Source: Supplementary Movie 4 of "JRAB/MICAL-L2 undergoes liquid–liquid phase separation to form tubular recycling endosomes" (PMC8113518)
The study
The authors investigate JRAB/MICAL-L2, a multidomain protein that binds the small GTPases Rab8A and Rab13, and its part in forming tubular recycling endosomes. They combine cell imaging and biochemistry with imaging of single purified molecules.

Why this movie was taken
It is one of two high-speed atomic force microscopy (HS-AFM) movies of JRAB deletion mutants; the other shows JRABΔCT. This one shows JRABΔCC (CC stands for coiled-coil). No cells are filmed: the mouse protein was purified from HEK293 cells and anchored by an N-terminal His6 tag to mica coated with Ni2+, then scanned in buffer at room temperature in tapping mode. There is no fluorescent marker; the brown-to-yellow colour scale represents surface height, brighter being higher. Single panel, 10 frames per second; the printed clock runs from 0 to 19.3 s. Scale bar 50 nm.

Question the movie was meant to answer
What shape does a single JRABΔCC molecule have in solution, how are its parts arranged, and does its shape change over time?

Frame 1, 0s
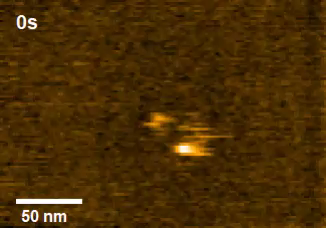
JRAB/MICAL-L2 is a multidomain Rab effector, and this movie follows what appears to be one copy lacking its coiled-coil domain. Other work places the CH and LIM domains near the N terminus and the coiled coil toward the C terminus, linked by an intrinsically disordered region. The coiled coil binds the LIM domain to give a closed form. Rab13 binds the C-terminal region, overlapping the end of the coiled coil, and competes with LIM to open the protein. Earlier biochemistry found JRABΔCC constitutively open, and it still carries the C-terminal tail (PMC6728388). The experiment asks how the remaining folded parts and flexible links arrange themselves when the clasp is missing. The N-terminal His tag holds the protein to the mica but should leave much of the chain free to move.

At 0 s the molecule is extended rather than compact: a tall, dense body, probably a folded domain, lies about 30 nm from a lower, more ragged one. Between them, and beside the tall body, the protein appears only as broken streaks along single scan lines, suggesting segments that shift faster than the tip can trace them, though tip drag could contribute. Height alone does not identify either end, and one frame cannot exclude two neighbouring molecules; persistent joint motion would support a single chain.

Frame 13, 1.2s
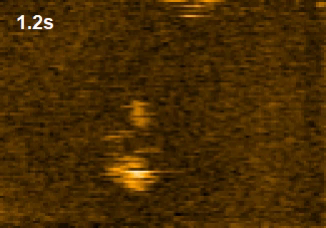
JRABΔCC keeps changing shape on a sub-second scale, as expected for folded parts joined by a flexible chain. At 0.3 s the two bodies gather into one dense cluster, with their high points only about 15 nm apart. They part again by 0.4 s, come no closer than about 20 nm in the next few frames and end almost 50 nm apart, so this is fluctuation, not steady opening. Thermal motion probably drives it, with some pushing by the tip possible.

The taller body ends about 40 nm from where it began, while its partner shifts only about 15 nm. The less mobile part may therefore lie nearer the N-terminal His-tag anchor, although weak sticking to the mica could also hold it. Streaks keep appearing between the bodies, sometimes nearly bridging them, and this continued pairing favours one linked molecule without proving it. The taller body looks lower and more broken up at 0.2–0.4 s, dense at 0.5 s, and lower once more at 0.6 s, more likely from rapid movement or reorientation under the tip than from unfolding. Separate material at the field's edge is probably another molecule.

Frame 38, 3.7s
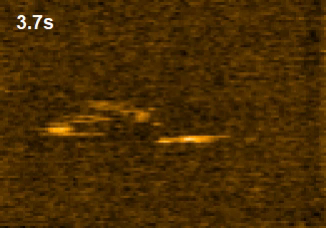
JRABΔCC behaves like a tethered arm swinging about one fixed end. The smaller body stays within about 10–15 nm of its place, while the larger one lies on one flank at 1.6 s, about a quarter-turn away at 2 s, back by 2.4 s, and on the opposite side at 3.3 s. This strengthens the idea that the smaller body lies near the N-terminal His-tag anchor, though nonspecific adhesion could also pin it.

At 2 s and 3.3 s a low strand nearly joins the bodies, straight and then arched, which favours one molecule with a bendable, probably disordered linker. Reach changes as well as direction: the bodies are about 45–55 nm apart from 1.6 to 2.4 s, with tall material only about 20 nm from the base at 2.5 s and the two parts about 30 nm apart around 3–3.2 s, before the arm extends again.

At 3.7 s tall material lies on both sides of the pivot. The thin, abruptly cut streak may be the mobile part caught twice as it jumped during one scan, although a third segment or second molecule is possible. No stable refolding into a compact form is seen.

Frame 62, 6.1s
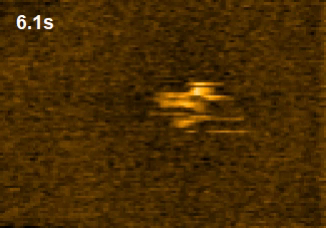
JRABΔCC first keeps an extended posture, then its larger part swings inward and the whole molecule gathers up. From 4.1 to 5.3 s the larger body is seen on one flank, about 45–60 nm from the smaller one. A low, curved strand nearly joins them at 5.3 s, as expected for a slack, probably disordered linker. By 5.7 s the larger body has moved in to about 30–35 nm, and from 6 to 6.1 s the protein is a ragged cluster of two or three lobes, with less than half the earlier spacing. Thermal collapse of the linker or weak contacts between domains could bring this about; either way, close approach does not require the coiled coil. Whether the compact state lasts cannot yet be judged.

The far streak at 3.7 s was gone by 4.1 s, which favours a brief jump over a lasting third segment. The smaller body also travels about 30 nm between 4.1 and 6.1 s, in small steps, not one jump, so the pivot is not strictly fixed. Its attachment may be creeping or yielding to the tip, or the whole field may be drifting slowly.

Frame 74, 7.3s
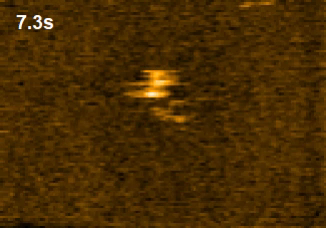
JRABΔCC does not hold its compact form. The cluster persists at 6.3 s as a broad, broken tangle, but by 6.5–6.7 s the larger body has sprung out to about 60 nm from its partner. Weak, reversible contacts or plain chain fluctuation would explain this better than a stable clasp, fitting loss of the coiled coil, though without full-length protein here the link is a guess.

The linker is now traced well enough to strengthen the single-molecule reading: nearly straight at 6.7 s, then doubled back in a hairpin at 6.9 s. It is probably slack and flexible, although motion during the scan could distort that bend. By 7.1 s the larger body lies on the opposite flank, roughly 80 nm from its 6.7 s position and about 40 nm from its partner, and by 7.3 s it has drawn in to about 30 nm.

The smaller body stays within about 5 nm, so its earlier shift gave way to renewed holding. The larger part's two tall lobes at 7.3 s may be separate domains or one caught twice.

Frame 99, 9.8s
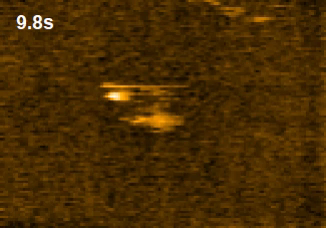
JRABΔCC stretches and gathers again without settling into either shape. From the close spacing of about 30 nm at 7.3 s, the larger body moves out to about 60 nm by 7.7 s. It swings around the base to the other flank by 8–8.1 s, draws in to about 35 nm by 8.4 s and is out again at 8.6 s. It then reaches about 75 nm at 9 s, two and a half times the starting distance, and is drawn back to about 40 nm by 9.8 s, much as a thermally driven flexible chain would behave. 

The linker appears as scattered patches at 8.6 s, a ragged mass near the smaller body at 9 s and a nearly continuous strand at 9.4 s. Probably disordered chain is bunching and paying out, though small folded segments could contribute. The abrupt, one-line streaks at 9.7 and 9.8 s are more likely movement or tip drag during one scan line than a rigid rod.

The smaller body shifts about 15 nm by 8.6 s, then barely moves while its partner sweeps around, so it still acts as the pivot. The larger body's two lobes at 7.3 s do not persist as a distinct pair, which favours one moving body.

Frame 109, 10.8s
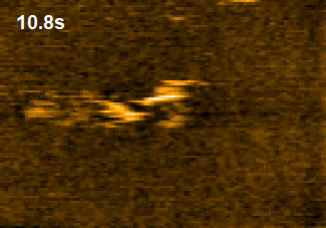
JRABΔCC keeps swinging and recoiling, then seems to be joined by a second molecule. At 10 s the larger body, about 35 nm out, is joined to its partner by tall material; by 10.1 s it stands clear at the same distance, by 10.3 s it reaches out to about 45 nm, and at 10.5 s it is pulled back into a compact cluster. The pivot barely moves, so the anchor is holding and the compact state again lasts only a fraction of a second.

At 10.6 s a tall body appears well to one side while the gathered molecule is still whole, and at 10.7 s low strands reach in from that edge without touching it. By 10.8 s low strands and lobes run between them, spanning about 2.5 times the 10.3 s spacing. A loosely held neighbour drifting in is the likeliest source; the original chain suddenly paying out is less likely, since its own mass stays in place. The two may be touching, entangled or merely overlapping under the tip, so binding cannot be claimed. From here, lobes can no longer be safely assigned to one chain.

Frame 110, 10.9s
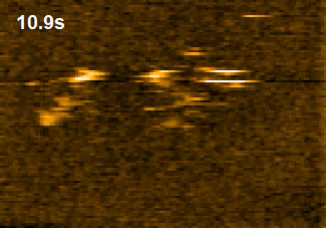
The two presumed JRABΔCC molecules come apart within 0.1 s. The slanting mass that joined them at 10.8 s is gone, leaving bare mica between two groups. The outer low body on one side and the low lobe on the other hardly move, so the material between them has split or recoiled toward each end. This favours entanglement, weak contact or overlap over stable binding, although a linker moving too fast to trace could still cross the gap.

One group now has a tall body and a lower one with patchy material between them, the same two-body layout seen earlier in the original molecule. That strengthens the two-molecule reading. The other group is spread out: its low lobe probably marks the anchored end, with ragged, probably disordered chain and two taller parts beyond. The farthest part appears as sharply cut, separate streaks, as expected for a mobile segment jumping between scan lines or dragged by the tip, so the taller parts cannot be counted as distinct domains.

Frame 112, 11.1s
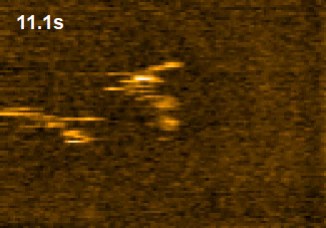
The two presumed JRABΔCC molecules now move independently, with a gap between them at both 11 and 11.1 s. This strengthens the two-molecule reading and argues against a lasting bond, though an untraced fast strand is still possible.

The anchored molecule keeps its low base almost fixed while the rest reels in. The far streaks on its outer flank are gone by 11 s, when taller parts stack up beyond the base. By 11.1 s the tallest part has swung toward the neighbour, with ragged, probably disordered chain and an extra low lobe beside the base. That lobe could be a small folded segment or bunched linker.

The neighbour draws its two bodies together at 11 s, then by 11.1 s stretches away from the anchored molecule, out of the field. Its lower part slides in each step, so its stillness at 10.9 s was brief and its hold on the mica is probably weak, as expected for a drifting molecule, though the tip may help push it.

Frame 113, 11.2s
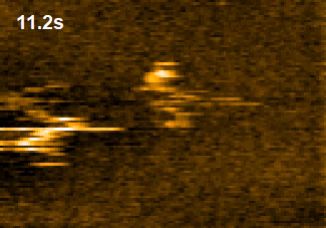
The neighbouring protein piles up at the field's edge while the anchored JRABΔCC stays separate and keeps fluctuating. In one frame, the neighbour's thin, stretched form gives way to a tall, zigzag mass more than twice as broad across the scan lines, with low patches on one flank. Its chain may have recoiled from outside the field, but so much tall material makes another arriving molecule or a small aggregate plausible. My picture of a single two-body neighbour is therefore no longer secure. The sharp streak toward the anchored molecule occupies one scan line and stops short of it, so it suggests a jump or tip drag rather than renewed contact.

The anchored molecule's tall part gathers into a denser body and shifts slightly away from the neighbour. Its base moves only a little, while the extra lobe breaks into ragged patches, favouring bunched linker over a stable folded segment. Thin streaks on the opposite flank probably record a fast, loose segment.

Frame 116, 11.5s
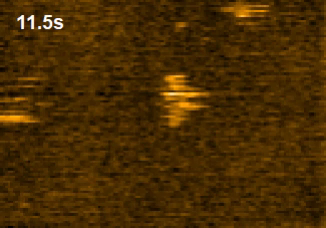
The anchored JRABΔCC keeps its hold on the mica and draws its parts together, while the neighbour withdraws and comes back. The base stays nearly fixed throughout. At 11.3 s the larger body sits apart from it, with a gap and a one-line streak suggesting a jump. By 11.4 s that body is compact and tall, with ragged, probably disordered chain toward the base. At 11.5 s it is no longer distinct, and the protein forms an almost continuous, lobed column, lower over most of its length. The larger body has probably tipped or moved in against the linker; unfolding is unnecessary to explain the lower height.

The neighbour's tall mass shrinks within 0.1 s, is almost gone by 11.4 s, and is partly back at the edge by 11.5 s. Such brief occupancy fits protein held loosely just outside the field and reaching in and out, not a settled aggregate. A small speck beyond the anchored molecule at 11.3–11.4 s is probably separate drifting protein. The body at another edge at 11.5 s lies where protein has come and gone since the first second, so it is probably a second neighbour.

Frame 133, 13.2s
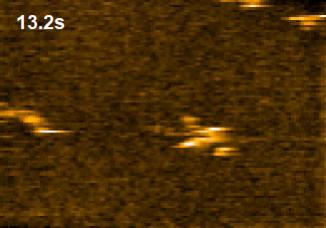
The anchored JRABΔCC opens, folds up over its base, then its larger part comes out on the opposite side. The column at 11.5 s has opened by 11.8 s into a tall, hooked body about 45 nm from the low base, joined to it by broken strands. From 11.9 to 12.3 s the molecule is mostly drawn in, with tall material close to or over the base, apart from a brief opening into a C at 12.2 s. By 12.4 s the larger body stands about 40 nm out on the other side. Its return as a distinct body supports tipping or close packing at 11.5 s rather than unfolding. By 12.9 s it has turned through roughly an eighth of a circle, passing through a bunched state at 12.7 s, so reach varies here too. Thermal motion on a flexible linker would do this, though tip pushing may contribute.

The base moves about 10–15 nm between 12.6 and 12.9 s, from slow creep of the anchor or drift. At 13.2 s the molecule is a compact zigzag of several lobes, in which the two bodies cannot be assigned.

The neighbour keeps reaching in from its edge. At 12 s its tall body comes closest, with a gap of roughly 20 nm left; it spreads broadly at 12.4 s and shows a continuous strand at 13.2 s, still separate. Other protein stays at a second edge.

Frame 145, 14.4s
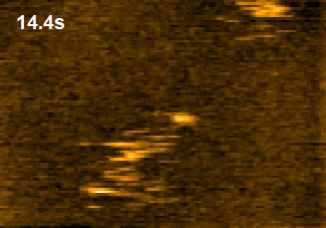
The anchored JRABΔCC opens its zigzag into two linked bodies, then swings its larger part toward the neighbour, which appears to join it again. By 13.4 s the tall body stands on one flank, and at 13.5 s it draws in to about 25 nm. At 13.6 s an arched strand connects it to the low base, as expected for a slack, probably disordered linker. The protein blurs into a low, broad tangle at 13.8 s, then shows two parts again by 14 s, so this was probably fast rearrangement under the tip rather than unfolding. The base region shifts only modestly, and its position suggests that the small low patch at 13.2 s was already the base.

The neighbour shows at its edge until 13.5 s, leaves only a trace at 13.7 s and re-enters at 14.2 s. By 14.4 s ragged lobes and streaks run from the base almost twice as far as the 14.2 s spacing, and nothing separate remains at the neighbour's edge. Overlap or entanglement of two chains is likelier than one chain paying out, but binding cannot be claimed. Different protein stays at another edge throughout, so the anchored molecule has at least two neighbours.

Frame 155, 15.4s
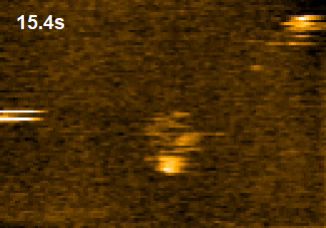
The anchored JRABΔCC separates from its neighbour and returns to its two-body form, then stretches and recoils around its base. By 14.6 s a gap divides the strung-out mass into a low base and taller body, still joined by faint strands, and separate material toward the neighbour's edge. That material is no longer visible by 14.9 s, which again favours brief overlap or entanglement over stable binding.

The larger body stays fairly close to the base until 14.9 s, reaches roughly half as far again by 15.1 s with a broken strand trailing behind it, and is drawn back by 15.4 s. This extension and recoil fits thermal motion of a flexible, probably disordered linker, with some tip pushing possible. The base barely shifts, so the anchor holds. The patch between the bodies at 15.4 s may be bunched linker or a small folded part.

Protein near the edge at 15.2 s, gone by 15.4 s, may be the neighbour returning or another drifting molecule; the new flat streaks at another edge cannot be assigned.

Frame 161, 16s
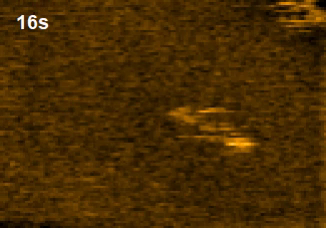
The anchored JRABΔCC pays its chain out and recoils twice before its larger part swings toward one flank. The larger body moves out by 15.5 s, draws in, reaches out again at 15.7 s on a zigzag strand, and is pulled close at 15.8 s. That strand, traced almost continuously from the base, supports one chain with a bendable, probably disordered linker. Reach changes within 0.1 s, as expected for thermal motion, though the one-line streak at 15.8 s suggests a jump or tip drag.

The base end barely moves, but the chain beside it repeatedly curves out and doubles back, as an arch, a C and, at 16 s, a sideways V. Because the bend keeps facing the same way, a hinge or short stiffer segment near the base is possible, though surface contact could also guide it. The patch seen between the bodies at 15.4 s does not persist, favouring bunched linker.

A tall body enters from the edge nearest the larger body at 15.5–15.9 s and is gone by 16 s, without visible contact; it may be the earlier neighbour. Different protein stays at the opposite corner of the field throughout, so at least two other molecules are nearby.

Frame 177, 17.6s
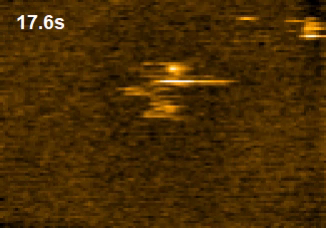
The anchored JRABΔCC swings its larger part from one flank, through a compact state, to the side facing protein held at one corner of the field, while its base stays nearly fixed. Reach is long at 16.5 s, about half that at 16.8 s, long again at 17.1 s (about 60 nm) and collapsed at 17.3 s. This supports repeated thermal folding and paying out rather than opening to a preferred shape, though tip pushing may contribute. By 17.6 s the larger body has drawn apart again, with a side lobe that may be bunched linker.

The strand at 16.3 s leaves the base fairly straight and bends farther out, so the hinge I suggested near the base now looks less likely than a chain able to bend at several places. The larger body's two tall lobes at 16.5 s may be separate domains or one caught twice.

At 17.1 s the larger body reaches toward the corner protein, now the only neighbour in view, but a gap remains. Their proximity therefore does not guarantee contact.

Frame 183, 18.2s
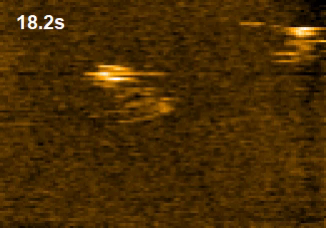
The anchored JRABΔCC reaches toward the protein at the corner of the field, recoils, then swings its larger part through about a quarter-turn to the opposite flank. The larger body is dense at 17.7 s, opens into a low zigzag at 17.8 s, and by 17.9 s stands tall again about 45 nm from the base, half as far again as at 17.6 s. It draws in to about 25 nm at 18 s and is out on the other side, almost 50 nm away, by 18.1 s, where it remains at 18.2 s. The base hardly moves, so thermal swinging on a flexible linker still fits, with tip pushing possible.

The side lobe stays on one flank of the chain through 17.9 s and becomes the bend of a sideways V at 18 s. This keeps a preferred bend or small folded segment plausible, so I discounted a hinge too readily. By 18.2 s only low, looping strands lie there, probably slack linker or one strand caught in several positions.

The neighbour extends inward from the corner at 18.1–18.2 s, without visible contact.

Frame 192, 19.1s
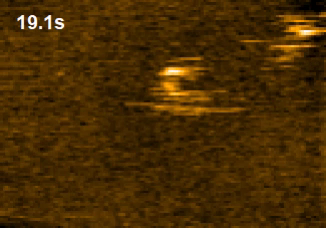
JRABΔCC draws its larger part back from the flank, past the base, and out on the neighbour's side. From 18.2 to 18.4 s the larger body moves in from almost 50 nm to about 30 nm. It reaches partly out again at 18.5 s, gathers in at 18.6 s, edges out once more at 18.7 s and lies only about 20 nm from the base at 18.8–18.9 s before appearing on the other side by 19 s. Such hesitant travel fits a thermally driven flexible chain better than a directed stroke, though tip pushing may contribute.

At 19–19.1 s the linker forms a C, bowed away from the neighbour, on the flank where the earlier side lobe lay. A recurring bend near the base remains plausible.

The base blurs at 18.8 s and becomes compact again by 19 s, then spreads toward the neighbour at 19.1 s with long streaks. Its anchor may have slipped, or loose chain may be sweeping beside it.

The neighbour repeatedly extends and recoils around a tall part that stays at the edge, so it may be tethered here rather than simply drifting. A gap still separates the molecules.

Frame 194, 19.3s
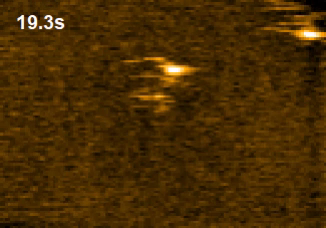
JRABΔCC ends the movie still rearranging, with its linker changing shape much more than the distance between its two ends. At 19.2 s the C has become a zigzag, whose lower bend bulges toward the neighbour instead of away from it, and by 19.3 s the tall body has become dense again, separated from the low base by a nearly empty gap with streaks on the opposite flank. This reversal within 0.1 s weakens the preferred-side hinge I kept open and favours a chain able to bend either way. The base is compact again at 19.2 s and stays put at 19.3 s, so its spread at 19.1 s was more likely loose chain sweeping past than an anchor slip.

The neighbour retracts to the edge, then partly re-extends without visible contact.

Over 19 s, the protein mostly appears as two bodies on a flexible, probably disordered tether, collapsing only briefly. Tip forces may contribute, and without full-length protein here, the effect of losing the coiled coil remains an inference.

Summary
JRABΔCC behaves as two bodies joined by a flexible, probably disordered chain. A low base, probably near the N-terminal His-tag anchor, holds to the mica, moving only by slow shifts that may be anchor creep or stage drift, while a taller, probably folded body swings around it. The bodies are about 30 nm apart at 0 s and about 50 nm apart at 16 s. Away from the crowded stretch, the tallest part is typically about 43 nm from the base and mostly ranges from 20 to 65 nm, on several sides. The molecule gathers into compact clusters at 0.3, 6–6.3, 10.5, 12–12.3, 17.3 and 18.9 s, but each opens again within about half a second. The linker arches, doubles back and straightens, best traced at 6.7, 6.9, 13.6 and 15.7 s. Other protein seems to overlap it at 10.8 and 14.4 s, then separates quickly. "The neighbour" is at least two molecules: one reaches in from one side at 10.6–14.4 s, while other protein sits at a different edge in the same frames. Corner protein at 16 and 19.3 s is not that first molecule's position. Thermal motion probably drives the changes, with some tip pushing possible.

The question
The movie answers partly. It shows clearly that the shape changes, within 0.1 s at times, and that no single shape lasts. The usual arrangement is two bodies on a bendable tether, seen at 0, 9.8, 16 and 19.3 s, with short-lived compact states. Such dumbbells are common among disordered proteins, and a power law for fully disordered chains on mica (PMC9776203) gives about 30 nm for some 550 residues, so a disordered linker is plausible at the spacing seen here. The companion movie of JRABΔCT, the closed form, is the best control: it stays one dense body with short fringes, its greatest extent typically about 36 nm against about 64 nm for JRABΔCC in the first 10.5 s. With earlier biochemistry (PMC6728388), this supports the coiled coil as the clasp. It is one molecule of each kind, and full-length JRAB is not shown. Height cannot tell which body contains the CH or LIM domain, and scan-line streaks hide the fast segments. Frames from 10.8 to 11.2 s and around 14.4 s are the least secure, because other protein intrudes.

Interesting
First, compact states recur without the coiled coil. They could reflect weak contacts among the remaining domains or simple chain fluctuation. I am confident they recur, but unsure of the cause. Their dwell times could be compared with full-length protein at several tip forces and salt concentrations. In another disordered protein, chain motion did not depend on scan speed (PMC9776203), and the same test would settle the tip's role here.

Second, the linker often shows a side lobe or bend near the base, as at 16 and 17.6–18 s. A short folded segment or hinge is possible, but my confidence is low, since the bend reversed at 19.2 s. Averaging many molecules, NMR of the isolated linker, or deleting the segment would test it.

Third, molecules overlap and part within about 0.1–0.5 s. Exposed surfaces might allow weak self-association, but entanglement or chance crowding is at least as likely. Mass photometry or analytical ultracentrifugation over a concentration range, plus HS-AFM at sparser coverage, could separate these.

